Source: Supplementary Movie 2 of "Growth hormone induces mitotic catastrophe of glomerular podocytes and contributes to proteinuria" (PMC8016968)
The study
The authors expose podocytes, the highly differentiated and normally quiescent epithelial cells of the kidney filter, to excess GH, in culture and in mice, and test how the cells respond and which signalling pathways are involved.

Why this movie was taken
It is the GH-treated member of a pair; Supplementary Movie 1 shows control podocytes. The cells are conditionally immortalised human podocytes; the culture protocol differentiates them for 14 days at 37 °C. For live imaging, cells at about 60% confluency were treated for 48 h, then filmed for 2 h on a Leica SP8 confocal microscope with a 63x oil objective. The GH dose for this movie is not stated. The file is a single greyscale panel that looks like transmitted light; no fluorescent marker is stated. It has 17 frames, with no clock or scale bar visible in the frames supplied; the frame interval is not given.

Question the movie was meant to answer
What do GH-treated podocytes do during the filming period, and does their appearance indicate any particular cell-cycle state?

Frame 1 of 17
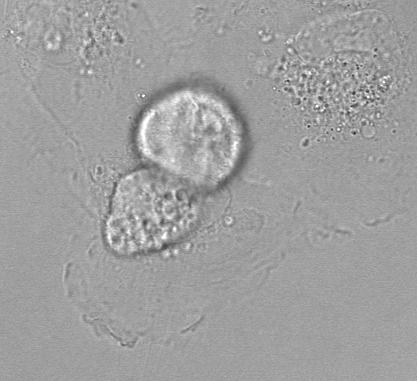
Podocytes wrap the glomerular capillaries with interlocking actin-based foot processes, and mature ones normally stay out of the cell cycle. Because they replace themselves poorly, a podocyte pushed back toward division risks losing its grip: rounding for mitosis means dismantling the adhesions and actin that hold it down, and in other studies such attempts often end in failed division, detachment or death. Here differentiated human podocytes have had 48 h of excess GH, and the movie asks whether any are attempting this.

Two states coexist. The podocytes toward the upper corners are well spread; one shows an intact oval nucleus beside a crowd of granules, probably lysosomes, lipid droplets and other vesicles, as expected of an interphase cell. A thin lamella with folded, ruffle-like edges spreads below the centre. Against it sit two rounded bodies pressed together, thick enough to refract light strongly at their margins. One is nearly spherical and fairly smooth; the other is smaller, angular and packed with vesicles or vacuoles.

The pair could be daughters late in division, but their unequal contents, and the absence of a clear metaphase plate or midbody, leave other readings open: two touching cells, or one or both detaching or dying. Without a DNA or spindle marker, rounding alone cannot fix the cell-cycle state.

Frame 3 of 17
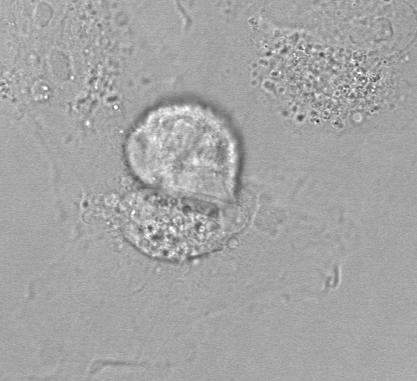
The vesicle-filled podocyte is flattening and regaining ground on the substrate, while its partner stays tall and rounded. By the current frame the lower cell's steep, refractile margin has weakened all round, and it has stretched sideways into a thin, vesicle-bearing apron at one end and a clear flange at the other. Spreading like this probably needs new adhesions and actin-driven protrusion, so it weakens the idea that this cell is dying or detaching. It also counts against a cell still in mitosis: in other cultured cells, mitotic integrins bind matrix but cannot link to actomyosin, which prevents spreading [PMC10104879].

The upper cell changes from a near-sphere to a dome with a flat, nearly straight base against its neighbour, but its footprint has not grown and its rim is nearly as steep as before. The contact is broadening, probably through adhesion and cortical tension, rather than narrowing as in an ingressing furrow.

Daughters re-spreading after mitosis remain possible, with the lower cell ahead. No chromosome plate or midbody is visible, so the upper cell's cycle state stays open. The spread neighbours remain interphase-like.

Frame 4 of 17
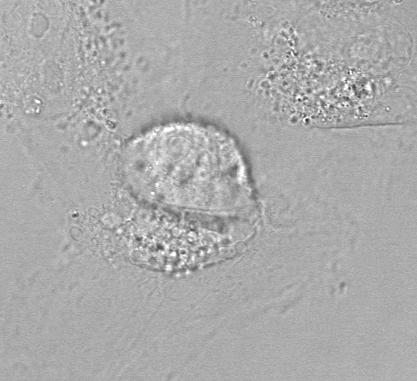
The upper podocyte has now begun to spread too, so the pair is moving together from a rounded state back toward an adherent one. Its dome drops and widens, and on the flank facing the left-hand neighbours the steep refractile margin gives way to a thin edge that merges with the substrate. Cortical tension is probably relaxing while new adhesions form. The upper cell lagged behind the lower one rather than failing to spread, so their unequal timing argues little for or against the two being daughters.

The straight boundary between them persists and lengthens, and at one end their margins now run into almost one continuous outline. That would suit sisters after cytokinesis, but also two adhering cells or an incompletely divided one. A faint ring inside the upper cell could be a re-forming nucleus or a vacuole; focus has shifted slightly, so I would not lean on it. Neither cell shows the large surface blebs of the dying GH-treated podocyte in the study's apoptosis movie, making death less likely.

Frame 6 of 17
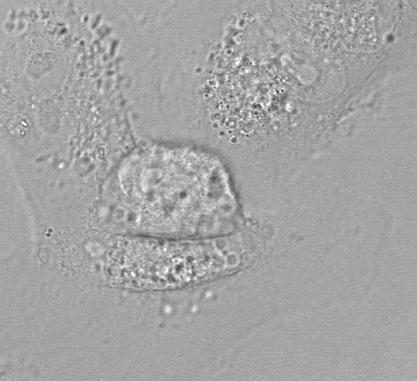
The two podocytes keep settling back onto the substrate and now share one thin, nearly straight border. The upper cell spreads toward the left-hand neighbour and its refractile rim weakens as the dome flattens, probably because cortical tension is relaxing while adhesions form. The left neighbour's margin now runs in a concave curve to the upper cell's shoulder, suggesting they adhere there and pull on each other.

Flattening exposes the upper cell's interior: a curved boundary surrounds the ring-like body I had discounted as a focus effect, and that body persists. A nuclear envelope around a nucleolus would fit, favouring interphase or mitotic exit over metaphase, but nested vacuoles could look similar. The left neighbour carries two nucleolus-like bodies, with a faint contour around at least one, so it may hold two nucleoli in one nucleus or two nuclei.

The right-hand neighbour shifts toward the pair, nucleus and granules together, and its long edge reorients, as in a migrating interphase cell. No midbody or cleavage is visible, so whether the pair are sisters remains unproven.

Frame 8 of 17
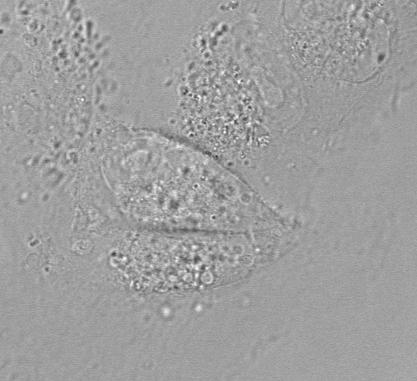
The upper podocyte is now polarising as well as flattening: its dome has become a wedge, drawn out along the shared border to a thin point beside its partner's tip. The pull is probably a mix of actin-driven protrusion, new adhesion at the point and tension in the now nearly straight free edge. Most of this reshaping comes in the second half of the interval, and the cell's footprint is now roughly half as large again as when it was round.

The ring-like body persists near the blunt end, so a lasting structure such as a nucleolus fits better than a focus artefact. At frame 7 the curved line around it closes into much of a broad oval, as expected of a nuclear envelope; by the current frame only its outer arc, on the blunt side, is clear. A margin of thick cytoplasm could still mimic it. I cannot yet make out a nucleus in the lower cell.

The border between the pair stays intact, with no furrow or midbody. The right-hand neighbour's granule-rich region advances until it abuts the upper cell's flank, which favours active migration. The pair look interphase-like, but any earlier mitosis remains unproven.

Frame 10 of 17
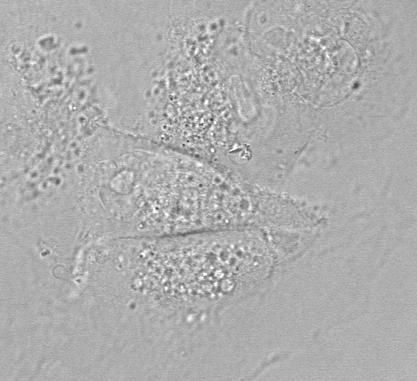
The upper podocyte is moving from early re-spreading into active protrusion at both ends. Its narrow tip widens into a broad, granular lamella, mostly in the second half of the interval, while its ring-like body shifts the opposite way, so the cell is elongating. Branched actin at the new edge probably drives this. Past the blunt end, the border between the pair bends away into a short, steep fold next to thin, clear cytoplasm. This is probably the start of a second lamella of the upper cell, though the lower cell could own it. The lower podocyte's vesicles shift toward its tip. The shared border lengthens and tilts but holds, implying strong adhesion.

The ring-like body is now a compact, sharply outlined oval with a curved line close by, again allowing a nucleolus inside a nucleus; a vacuole is still possible. With no condensed chromosomes, furrow or midbody discernible, the upper cell looks interphase-like.

The right-hand neighbour acquires a clear vacuole with refractile contents where it meets the upper cell, perhaps from endocytosis or vesicle fusion.

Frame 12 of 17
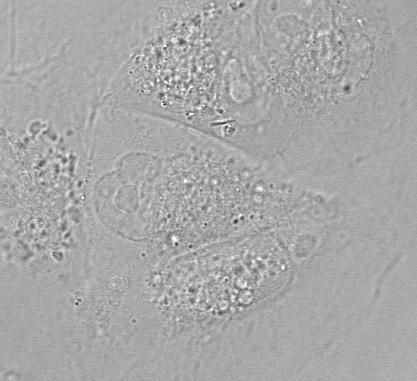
The upper podocyte makes its largest gain in area so far, spreading over roughly 1.6 times its previous footprint and exposing what is probably a large interphase nucleus. As the cell thins, a sharp contour bounds a vesicle-free region around the ring-like body, as expected of a nuclear envelope around a nucleolus, which argues against current metaphase. The envelope looks like one smooth arc at frame 11 but notched into a small and a large lobe now. That could be a lobed nucleus, two overlapping nuclei or, since focus also shifts, a fold newly in view. Lobed or double nuclei can follow failed division, but no division was seen here.

A broad clear lamella opens on both sides of the nucleus. Meanwhile the left neighbour's granular body slides along the upper cell's blunt end toward the lower podocyte, so protrusion and the neighbour's own movement may both make room. The border between the pair appears as low, parallel folds, but contact holds; the focus shift prevents a reading of tension. At the lower podocyte's tip a clear pocket rounds into a vacuole-like body about as wide as the nucleolus-like ring, probably too large for a midbody. The right-hand neighbour's granules move off, reversing their earlier approach.

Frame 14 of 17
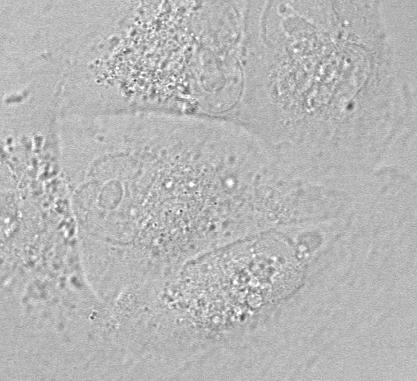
The upper podocyte keeps spreading, and its wedge becomes a broad lamella that bulges against its neighbours. The border with the right-hand neighbour changes from a taut diagonal to an outward arch by frame 13. The left border bows only afterwards, with the left neighbour's granules now packed along it. Lamellar protrusion, probably actin-driven, could be pushing these borders, though the neighbours' own movement could contribute. Granules draw back from the former tip toward the nucleus, suggesting lost polarity.

The nuclear notch and nucleolus-like ring persist through all three frames, so a fold merely crossing focus is less likely; a lobed nucleus or two overlapping nuclei remain possible. The right-hand neighbour now also shows a two-lobed nuclear outline, so irregular nuclei may not be confined to the once-rounded pair. Neither reveals whether division failed.

The lower podocyte stays compact, keeping the round body at its tip, as the folds beside it resolve into one sharp border that still separates the two cells. No mitotic figure or furrow appears.

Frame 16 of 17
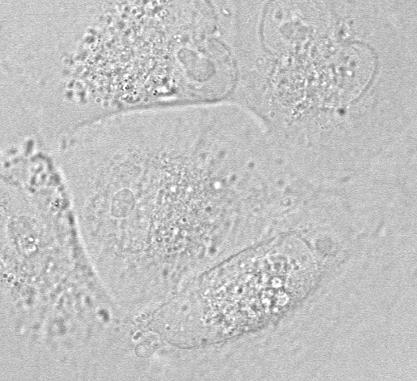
The once-rounded pair completes its return to the substrate as the lower podocyte, compact until now, also spreads. By the current frame it has a smooth-edged, almost vesicle-free lobe toward the left neighbour, while its vesicles gather centrally and its opposite tip thins. This is probably a new lamella, although an exposed nucleus could look similar.

The upper podocyte holds its ground. Its arched border pushes slightly further against the granule-rich neighbour and becomes more refractile, perhaps because the edges thicken or overlap, while its left corner rounds off. Its nuclear outline fades, but the other cells change focus too and the nucleolus-like body persists; since nucleoli normally disassemble in mitosis, envelope breakdown is unlikely.

The farthest podocyte shows two clear, rounded outlines flanking its granules, one containing a nucleolus-like body. It may be binucleate, which can follow failed cytokinesis, but overlapping cells are possible and no division was seen.

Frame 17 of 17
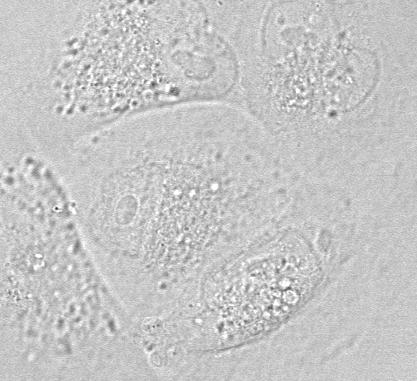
The pair ends the movie adherent, with the upper podocyte now holding its area rather than expanding. Its crowned border with the granule-rich neighbour curves a little more, but the corner toward the left neighbour falls back as that granule-rich cell shifts its vesicles outward along the same edge. Protrusion by one cell and yielding by the other are probably coming into balance. The left neighbour also spreads its piled-up granules and straightens its contact edge.

The lower podocyte's clear lobe loses its firm outline and blends into the substrate. That suits a thinning lamella better than a nucleus, although focus has changed.

The nucleolus-like body is still sharp, with a faint nuclear contour around it, and the lobed or paired outlines persist in the neighbours. The movie thus shows rounded cells re-spreading into interphase-like cells, some perhaps with irregular or double nuclei. Failed division could explain this, but no mitosis was seen; DNA and lamin labels, and comparison with controls, would be needed.

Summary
Podocytes hold on by actin and adhesions, which a cell must dismantle to round up and rebuild to spread. Here, after 48 h of GH, two touching cells begin rounded and re-spread while their neighbours stay adherent. The frame interval is unstated; if 17 frames evenly span the 2 h, each step is about 7.5 min.

The vesicle-filled lower podocyte flattens first (by frame 3, roughly 15 min), and the taller upper one follows by frame 4. The upper cell becomes a wedge by frame 8 and protrudes at both ends by frame 10 (about 65–70 min), probably driven by branched actin. Its footprint grows nearly fourfold by eye-drawn outlines, mostly between frames 8 and 14, then holds. Thinning exposes a large, probably nuclear contour around a nucleolus-like ring, hinted at from frame 6 and clearest at frames 12–14 (80–100 min). The lower podocyte spreads less than twofold and stays vesicle-rich. The border between them persists throughout. Neighbours migrate, change contacts and show lobed or paired nuclear outlines. Neither of the once-rounded cells visibly divides, fragments or detaches.

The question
The movie answers partly. It clearly shows what these cells do: two rounded podocytes flatten, spread and push against neighbours (frames 1–17). Cell-cycle state is less certain. Spreading itself argues against ongoing mitosis, because in other cultured cells mitotic integrins cannot couple to actomyosin and spreading is prevented [PMC10104879]. From about frame 10 the upper cell looks interphase-like, with a nucleolus-like body and, at frames 11–14, a nuclear contour. The rounding in frame 1 fits mitosis or its exit, but also partial detachment. No chromosome plate, furrow or midbody appears. The lobed outline in the upper cell (frames 12–14) and two-lobed or paired outlines in neighbours (frames 14–17) suggest earlier abnormal division, without proving it; failed cytokinesis is a known outcome when podocytes are forced into mitosis [PMC3624791]. In the control movie no comparable rounded pair appears, and the readable cells stay adherent; a separate GH-treated cell in the apoptosis movie contracts and blebs, unlike this pair. One field per condition, at different magnification and density and without DNA labels, cannot attribute the difference to GH.

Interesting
First, the upper podocyte goes from sphere to spread cell with a notched nuclear outline, without visibly dividing. It may have slipped out of mitosis undivided, or be a daughter from a division before filming. Confidence in the shape change is high, in slippage low. Filming H2B and tubulin reporters from before rounding would decide.

Second, at least two neighbours have lobed or paired nuclear outlines, and the left neighbour shows two nucleolus-like bodies (frames 3–8), so irregular nuclei may be common here. A control cell also has two nucleolus-like bodies in what looks like one nucleus, so that sign alone does not mean two nuclei. Binucleate or polyploid cells are possible, as are overlapping cells. Confidence is moderate. Lamin, DNA and membrane staining with DNA-content measurement, in GH and control cells, would test it.

Third, the touching pair differs in vesicle load throughout, and the vesicle-rich cell spreads less. This could reflect stress, altered endocytosis or lysosomal load, or mean they are not sisters. The difference is clear; its meaning is a guess. LysoTracker, dextran uptake, lipid dyes and lineage tracking would help.

